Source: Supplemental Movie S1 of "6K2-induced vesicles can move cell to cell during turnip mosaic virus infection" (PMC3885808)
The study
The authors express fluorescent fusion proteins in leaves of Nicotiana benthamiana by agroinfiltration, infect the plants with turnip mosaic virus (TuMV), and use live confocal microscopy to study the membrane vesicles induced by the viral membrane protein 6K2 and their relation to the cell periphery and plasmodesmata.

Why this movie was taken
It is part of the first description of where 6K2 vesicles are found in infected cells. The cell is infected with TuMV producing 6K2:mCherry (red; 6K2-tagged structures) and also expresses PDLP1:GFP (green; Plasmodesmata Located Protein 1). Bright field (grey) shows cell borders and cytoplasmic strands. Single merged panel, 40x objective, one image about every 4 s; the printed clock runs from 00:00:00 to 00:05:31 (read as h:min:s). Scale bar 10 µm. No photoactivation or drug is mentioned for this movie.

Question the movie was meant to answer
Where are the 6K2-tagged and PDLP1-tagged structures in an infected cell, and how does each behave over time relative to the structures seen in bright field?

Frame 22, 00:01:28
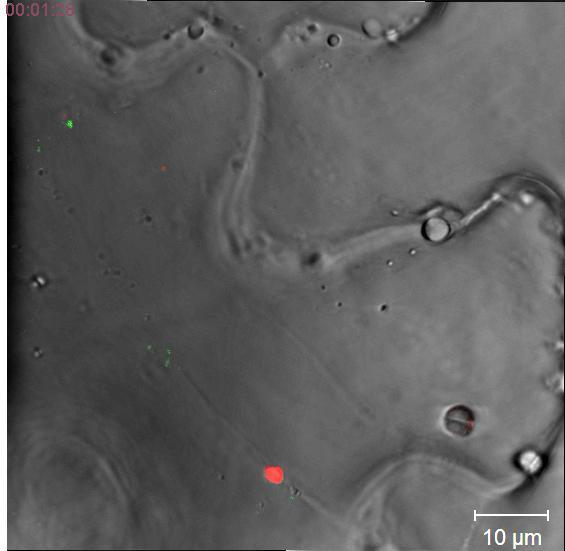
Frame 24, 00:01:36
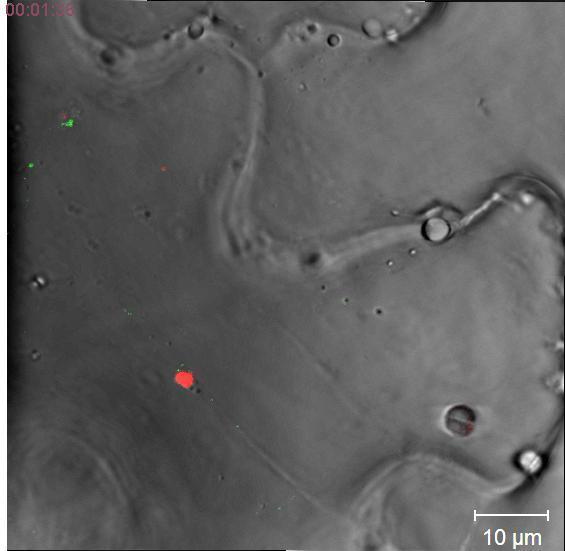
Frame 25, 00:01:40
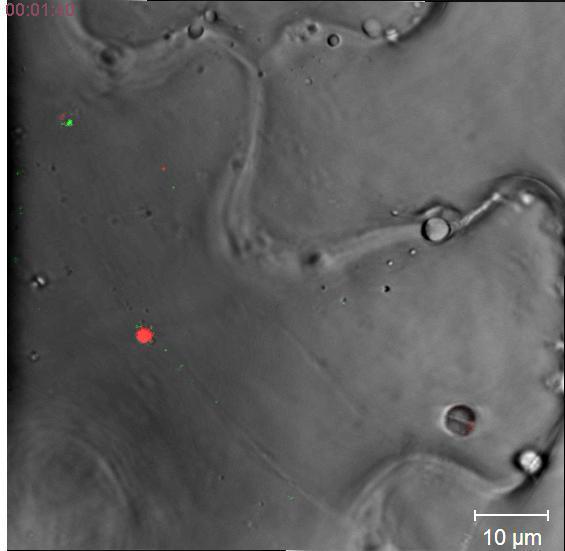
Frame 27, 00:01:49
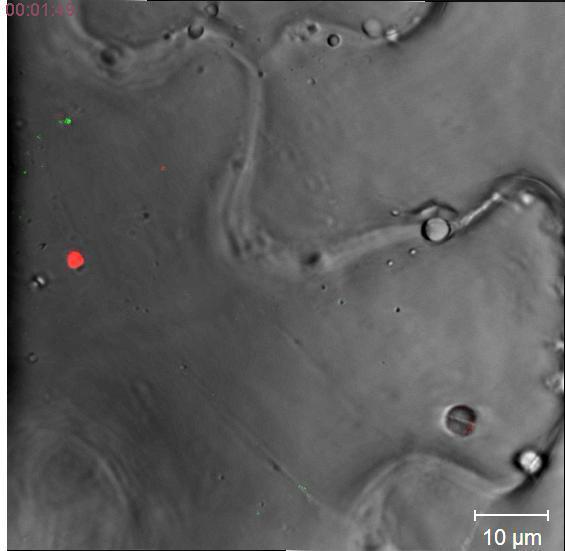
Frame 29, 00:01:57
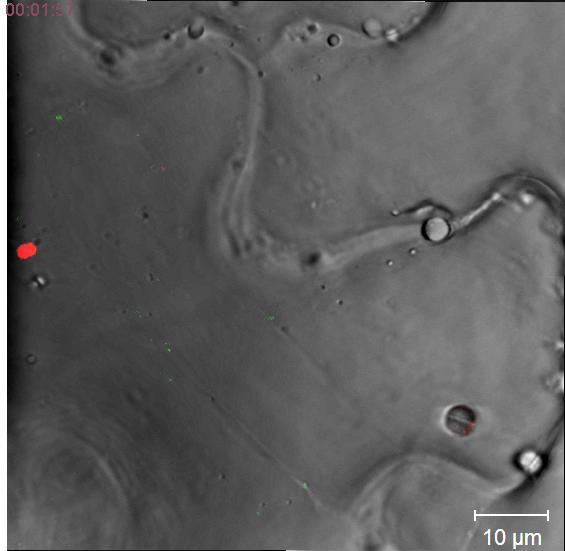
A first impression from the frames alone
6K2 signal builds up as a one-sided cap on a nearly stationary round organelle. Seen: the body is present from frame 1 with no 6K2:mCherry signal through frame 21. A weak patch appears on one edge from frame 22, fluctuates, and is brightest in frame 80, where it seems to bulge slightly beyond the outline. Other refractile bodies in the field gain no such cap. The dark band tilts as signal first appears. Established: TuMV 6K2 vesicles associate with chloroplasts in other work. Inference: viral membrane may be accumulating at, or budding from, one spot on a plastid, which would be the only gradual accumulation in a movie otherwise made of moving bodies. Turning of the body, a focus change or chlorophyll leaking into the channel could mimic this.

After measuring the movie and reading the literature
Viral-protein patch brightens as its organelle tilts
In one virus-infected leaf cell, a red patch on one side of a small round body brightens overall but also fades and recovers as the body tilts, so a single-plane movie cannot tell real build-up from the patch turning into focus.

This concerns one body in one cell of one movie. The decisive tests (z-stack, total patch signal, chlorophyll or envelope marker, mCherry-free control) cannot be run here, so the cause and the organelle's identity stay untested.

The cell is infected with TuMV, and 6K2:mCherry marks virus-induced membranes. Near a wall lobe sits a 4 µm round body split by a bright line. The first reader saw red signal build up on one edge and suggested viral membrane gathering on a plastid.

The patch is real. It is below threshold through frame 21, present in all 59 frames from 22 to 80, and ends about as bright as moving 6K2 vesicles; none of four other bodies gains it. But the build-up is not steady: red falls about eight-fold between frames 51 and 60, then recovers. A very faint tint is on the body from the start.

The body also moves. It turns about 16 degrees and shifts up to 0.7 µm while walls stay put. Red follows the tilt overall (detrended r 0.69, at most 0.26 for shifted copies), and in about five of seven tilt episodes it moves the same way. Tilts before and after onset do not overlap. This fits, by inference, a 6K2 mass beside the organelle rolling into the thin optical section.

Several measurements go against that being everything. In frames 22-45 and 63-75 red rises with time but not significantly with tilt; in two episodes it moves against tilt; a tilt model from frames 22-62 under-predicts the last nine frames two-fold; and the patch slides about 20 degrees around the body. Real accumulation may therefore contribute. Yet no clear vesicle is seen arriving, only two tiny specks, although the detector finds vesicles elsewhere in 62 of 80 frames. A growing mass could also turn the body. I give rolling 0.4, accumulation 0.25, an unattached vesicle 0.17, autofluorescence 0.13 and artefact 0.05. The 600-630 nm band makes chlorophyll less likely without excluding it.

Repetition is not testable: the only other movie shows no such body in sampled frames and no red channel. Fig. 1A shows the same patch, unmarked. TuMV 6K2 vesicles at chloroplast edges are already published (PMC3656112). What is left is a minute-scale record of one such patch, whose growth cannot be separated from the body's turning. A z-stack series with chlorophyll and envelope channels would decide: total patch signal stays constant if the body rolls, and rises if membrane accumulates.

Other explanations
1. Real accumulation or budding of 6K2 membrane at one spot (0.25), possibly combined with rolling. For: net rise; rise with time at nearly constant tilt in frames 24-45 (time 0.60, tilt 0.13) and 63-75; about two-fold residual at the end; late bulge. Against: about eight-fold loss from frame 51 to 60 and recovery in step with tilt; no clear vesicle seen arriving. Within 22-80 px of the body centre, only two specks (5 and 10 px) appear, in frames 73 and 79, while the same detector finds vesicles of 20 px or more elsewhere in 62 of 80 frames. The specks could be small carriers or compression noise; material arriving from above or below would be missed.

2. A separate 6K2 vesicle or strand drifting into focus beside or under the body, not attached (0.17). For: patch shifts about 20 degrees around the body; final brightness matches moving vesicles. Against: it stays at the body for 59 of 59 frames and follows its shifts.

3. Chlorophyll or other autofluorescence (0.13). For: faint tint before the patch; red is only a display colour. Against: the 600-630 nm band excludes the main chlorophyll peak (established), the patch is one-sided, and it ends as bright as 6K2 vesicles.

4. Compression or display artefact (0.05). Black-level clipping and compression can sharpen the onset and shape the faint blocks but cannot make the bright patch; no identical consecutive frames.

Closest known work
Nearest, opened: PMC3656112. In TuMV::6K2-GFP infected N. benthamiana, 6K2 vesicles lie at chloroplast peripheries at 48 h and later form tubular structures between clumped chloroplasts; Syp71 is needed for the later step. Same: virus, host, 6K2 at an organelle's edge. Differs: organelle identified as chloroplast, hours to days; no minute-scale brightening or tilt in the passages read. What is left as new: a minute-scale record of one 6K2 patch whose brightness covaries with the organelle's tilt, in one unidentified body.
PMC13583387 (opened): lipid droplets gather near 6K2 vesicles in TuMV infection; a 4 µm body would be unusually large for a leaf lipid droplet (inference).
PMC5322494 (search abstract only): another potyvirus 6K2 binds a chloroplast protein in chloroplast-bound complexes.
PMC3529358 (search abstract only): another virus's membrane protein associates with chloroplasts.
The earlier work on sequential ER and chloroplast recruitment, cited in PMC3656112, was searched for and not found.

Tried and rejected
Repeated frames: no identical consecutive frames. Whole-field focus change or drift: sharpness steady, landmarks under about 0.6 px. A thresholded centroid tracker jumped between objects and was discarded for template matching with the patch quadrant masked (correlation 0.93-1.00). Stale compression blocks: matching of patch chroma found no pairs. Arrival of a visible vesicle: a first list was truncated at frame 53; rerun on all 80 frames it found only two specks. Tilt as a full explanation: rejected, because it fails within frames 22-45 and 63-75 and under-predicts the end. Exchange of faint upper-edge red for patch red, which would support rolling: weak (rho -0.33) and block-shaped, not used.

